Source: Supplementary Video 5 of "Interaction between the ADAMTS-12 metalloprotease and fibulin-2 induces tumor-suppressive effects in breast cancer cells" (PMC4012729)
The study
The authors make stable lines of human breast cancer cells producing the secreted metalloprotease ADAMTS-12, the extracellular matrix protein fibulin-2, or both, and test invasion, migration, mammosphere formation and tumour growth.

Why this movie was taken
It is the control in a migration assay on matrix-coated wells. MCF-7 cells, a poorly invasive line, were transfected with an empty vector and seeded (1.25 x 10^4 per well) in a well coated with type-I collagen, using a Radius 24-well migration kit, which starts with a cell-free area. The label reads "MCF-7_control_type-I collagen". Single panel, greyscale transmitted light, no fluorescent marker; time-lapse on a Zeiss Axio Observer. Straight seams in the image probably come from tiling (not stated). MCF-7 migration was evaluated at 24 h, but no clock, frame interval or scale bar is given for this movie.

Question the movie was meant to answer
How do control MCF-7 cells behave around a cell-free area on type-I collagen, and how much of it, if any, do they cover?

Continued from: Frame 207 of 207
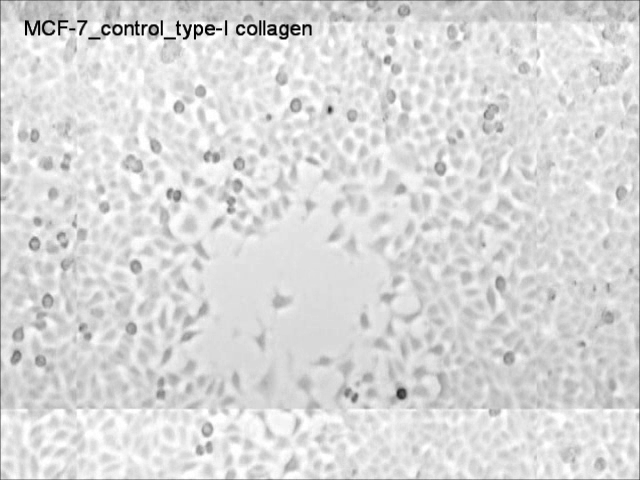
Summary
MCF-7 cells closed most of the gap as a cohesive, dividing sheet, but did not seal it. At frame 1, a crowded, incompletely sealed sheet surrounded almost bare collagen. Divisions were already visible by frame 7. By frames 22–55, internal patches had largely filled and edge cells entered both as a broad upper front and in linked strands. Leaders repeatedly extended, retracted or rounded up; some became daughter pairs and respread, so mitosis probably paused local advance and then supplied cells. Around frames 64–96, stretching opened bare pockets behind leaders, and thin links often preceded recoil. One leader separated by frame 117 but was back in contact by 135. The edge took in one stray around frames 97–105 and a second by 177, which then divided within the margin; a third stayed isolated. In known epithelial biology, integrins provide grip, actin drives protrusion and E-cadherin junctions transmit pull; none was labelled here. The gap's width roughly halved. Without a clock, these times are frame numbers only, and about one frame in three repeats its neighbour, so the 207 frames hold about 138 distinct time points.

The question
The movie partly answers the question. Control MCF-7 cells do cover type-I collagen: the gap falls to about 68% of its starting area at frame 55, 53% at 87, 30% at 148 and 17% (16–19%) at 207. These values carry a few per cent of uncertainty from pockets, pale cells and the tiling seam. Taken as a circle of the same area, the gap's radius shrinks at a near-steady pace until about frame 162, then at less than half that pace, as gains on some sides are offset by retreats on others. Cells advance mainly as a connected, uneven margin, with few lasting escapes. In two companion movies of similar frame count, measured the same way, about two-fifths of the gap remains for fibulin-2 cells on collagen and about half for control cells without coating. These are single wells with unstated frame intervals, so they are only a hint. The movie cannot give speed, identify the 24 h point or separate migration from division and spreading.

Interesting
First, the sheet makes sustained progress although individual leaders are unreliable. Neighbour support and crowding may rectify brief protrusions into net advance. The pattern is clear, the mechanism uncertain. Tracking nuclei while blocking division, or separately weakening E-cadherin, would separate these contributions.

Second, isolated cells reshape and extend divergent processes but mostly stay put, with one exception. A lower-left stray left the margin and moved about three to four cell lengths between frames 81 and 105, then wandered by no more than about a cell length to the end. Lone cells can therefore travel, but seem not to keep a stable front, so neighbours could aid persistence as well as restrain escape. Strays are few. Live Rac and actin reporters, with sparse and dense seeding, would test this.

Third, edge cells often round up; some divide, while others respread undivided. Two neighbouring leaders did one of each between frames 55 and 64. Mitotic release and brief adhesion loss under tension may therefore both interrupt advance; in other cells each can cause rounding (PMC9106588, PMC10165398). I am confident of the two outcomes, less of their causes. Histone and paxillin reporters could distinguish them, and laser-cutting tethers would test whether tension drives recoil.

